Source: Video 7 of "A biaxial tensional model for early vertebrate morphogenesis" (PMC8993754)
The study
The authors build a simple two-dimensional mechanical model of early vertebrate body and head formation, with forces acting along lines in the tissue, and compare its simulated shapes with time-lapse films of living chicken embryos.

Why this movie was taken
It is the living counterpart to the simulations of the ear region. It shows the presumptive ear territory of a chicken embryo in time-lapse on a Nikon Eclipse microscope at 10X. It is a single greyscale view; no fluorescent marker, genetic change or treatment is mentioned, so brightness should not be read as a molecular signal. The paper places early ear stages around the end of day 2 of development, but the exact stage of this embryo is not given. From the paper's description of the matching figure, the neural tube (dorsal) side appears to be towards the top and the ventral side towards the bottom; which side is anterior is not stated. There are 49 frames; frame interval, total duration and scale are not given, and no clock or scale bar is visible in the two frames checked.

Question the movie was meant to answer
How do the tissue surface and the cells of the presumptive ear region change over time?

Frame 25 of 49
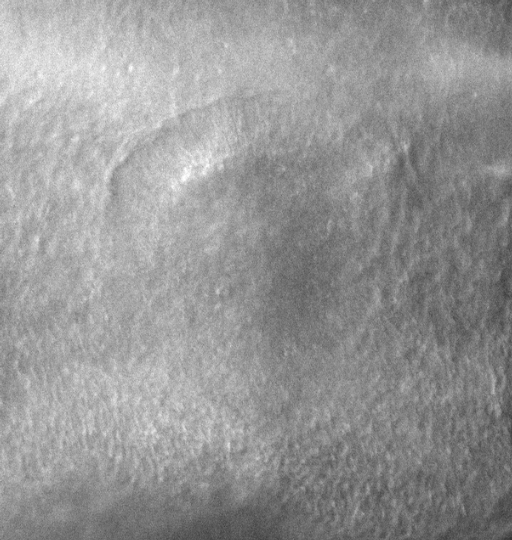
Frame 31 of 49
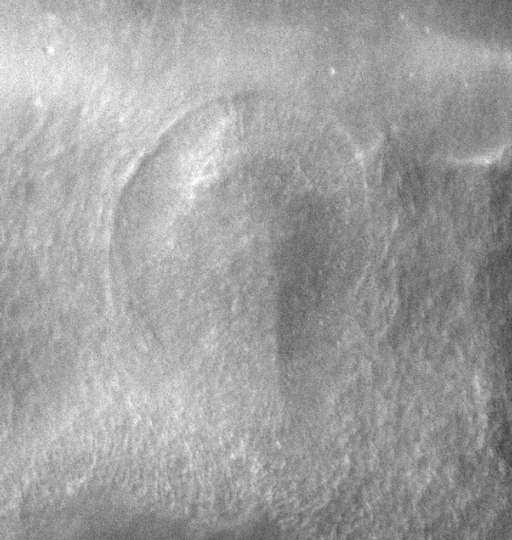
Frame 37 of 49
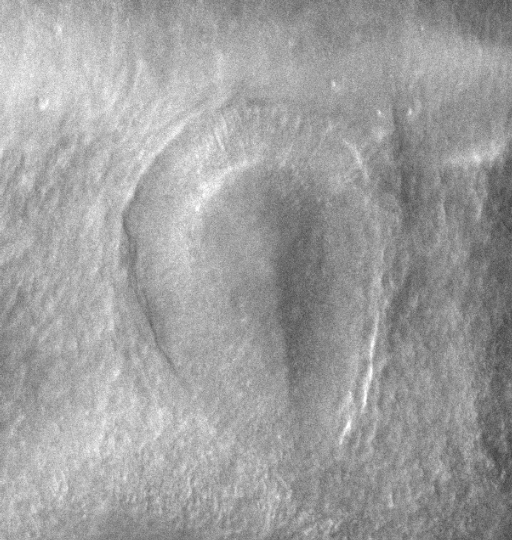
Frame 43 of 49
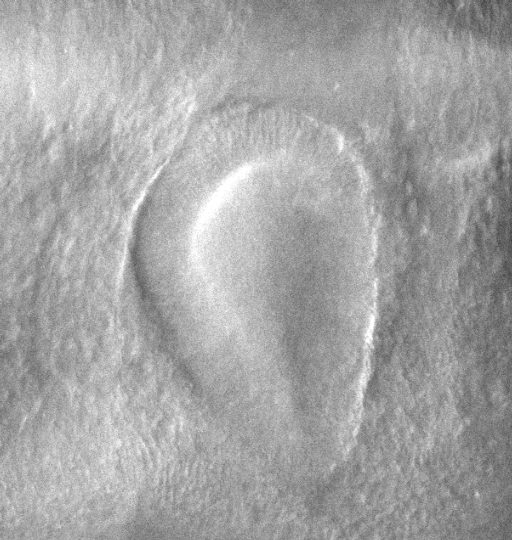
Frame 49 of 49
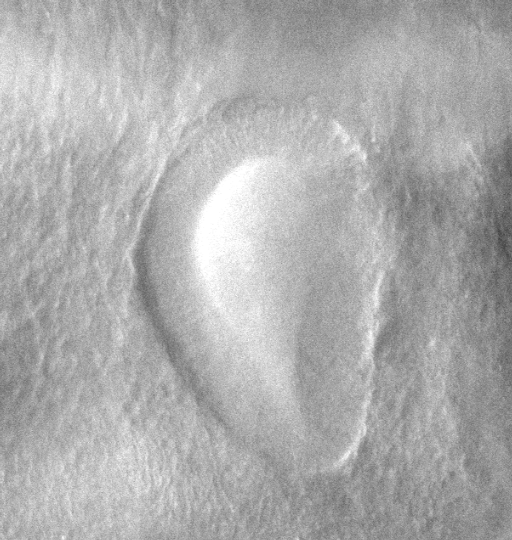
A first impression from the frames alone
A straight dorsoventral line divides the cup floor into two facets and persists while the shading on both sides changes. The dark central area gains one sharp, nearly straight edge by about frames 27 to 28, before the opposite rim is complete. The edge stays near the middle of the territory as the rims converge, points to the ventral tip, and is still there in frames 44 to 49 when the dark strip has turned grey and the facing half has become very bright. A smooth round bowl under oblique light should give a gradual shade; a persistent straight edge suggests a creased or V-shaped trough, or a structure beneath the floor. By inference the floor may fold along a dorsoventral line as tissue converges along the embryo axis, which would be a more anisotropic shape than a bowl. It could also be the shadow terminator of a smooth trough or an underlying boundary in hindbrain or mesenchyme.

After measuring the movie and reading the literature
A shade line in the forming ear
As the ear pit of one filmed chick embryo sinks in, a light-dark line appears down its floor towards the pointed lower end, but only its lower part is narrow late on, and whether it is a fold or just shading could not be tested.

What would decide the cause could not be done: there is no section, no depth image and no second light direction. The one runnable test, whether the line travels with the tissue, was inconclusive because floor texture matched too weakly between frames, although the same code recovered a synthetic convergence.

The chick ear begins as a thickened patch of surface tissue that sinks into a cup. In this movie of one embryo the cup narrows and becomes a pear with its point ventral. The first reader saw a straight line divide the floor.

A line does appear. Up to frame 21 an automatic search finds an edge no stronger than in other parts of the image. By frames 31-37 the step reaches about 17-22 grey levels, against 3-12 for the reversed polarity over the movie, and about 15-18 remains at frames 45-49. No compression blocking was found.

Three parts of the description do not hold as written. First, sharpness varies: in the ventral windows the edge is 5-8 pixels wide in 6 of 8 fits at frames 40-49, while higher up it is a broad ramp and, from frame 43, at least 68 pixels wide or unfittable in 6 of 6 fits. Second, before frame 40 the same fits found no narrow edge (0 of 12 below 30 pixels), although the eye and another fit do. Third, straightness is not proved, because the smoothed search draws equally straight paths in some early frames without a line.

Grey level is not slope here. The supplement describes a double-slit mask that raises contrast by interference. A smooth trough tapering to a point would give a wide ramp where the cup is wide and a narrow edge at the tip. I infer this at about 60%. A true crease stays possible at about 20%. An overhanging lip, a structure below, or an optical seam share the rest; a fixed vertical step in early frames is unexplained.

The paper's stills show similar edges in 2 of 4 panels of Fig. 8B and in the Fig. 4 ear, by eye. None of 3 other movies resolves the ear floor. The text leaves inward flexure aside, though a caption mentions lateral collapse of the ear. The nearest review describes the two phases of cup formation without a floor crease in the passages read; the classic scanning-EM study was unavailable. What remains new is only a timing and width measurement in one embryo. Score low.

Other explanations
1) True dorsoventral crease or V-shaped hinge, about 20%. For: narrow ventral edge at f40-49; line at y 340 drifts rightwards (x 274 at f28, 281 at f43, 299 at f49); optical flow has steep convergence at x 220-300 after f26. Against: broad dorsal half; optical flow follows the line itself, and floor texture correlated mostly 0.05-0.2 against 0.80-0.97 for the synthetic warp, so attachment to tissue is untested. 2) Overhanging wall or lip hiding the floor, about 10%. For: last Fig. 8B panel. Against: at f28-32 the left lip is well to the left of the line. 3) Structure beneath the floor, about 5%. For: unstained tissue that may pass light. Against: onset goes with invagination. 4) Camera, optical or registration seam, about 5%. For: a nearly fixed vertical step at x 226-245, y 130-180, in f1-22 and a bottom-edge step at x 271 in f28 that shares the line's column are unexplained. Against: no full-height step, the bottom step has opposite polarity, no blocking, and the line shifts.

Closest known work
Nearest: PMC8993754 (opened, the source): the same kind of edge is pictured in Figs 8B and 4 and 'lateral collapse' is mentioned; left as new is only the measurement of when the line appears and where it is narrow, in one embryo. PMC4322616 (passages opened): review of two-phase chick otic invagination (basal expansion, then apical shortening into a cup); same process, no floor crease in the passages read. PMC12505275 (passages opened): scanning EM of chick otic vesicle closure, HH16 to HH17+; concerns the rim. PMC2946559 (passages opened): Pax2 and invagination; no floor shape. PMC10045822 (passages opened): avian otic fate map, pear-shaped otocyst; no surface line. PMC9674774 (passages opened): nasal pit with the same double-slit contrast and grooves linked to hairpins; it cites its own ear movie (its Video 20), which I could not open. Alvarez and Navascues 1990 (scanning EM of this cup) was not available and may already describe the floor.

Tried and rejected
Does the line ride on the tissue? Optical flow includes the line itself; texture matching on the floor was too weak although it recovers a synthetic convergence: inconclusive, not negative. Straightness by path residual: not discriminating, since early frames without a line score as well. Compression seam: rejected; a fixed vertical step in early frames remains unexplained. Repeat in Video 2: ear too small. Texture left and right of the line: left higher by about 0.2-1.1 up to f34, no useful difference afterwards.

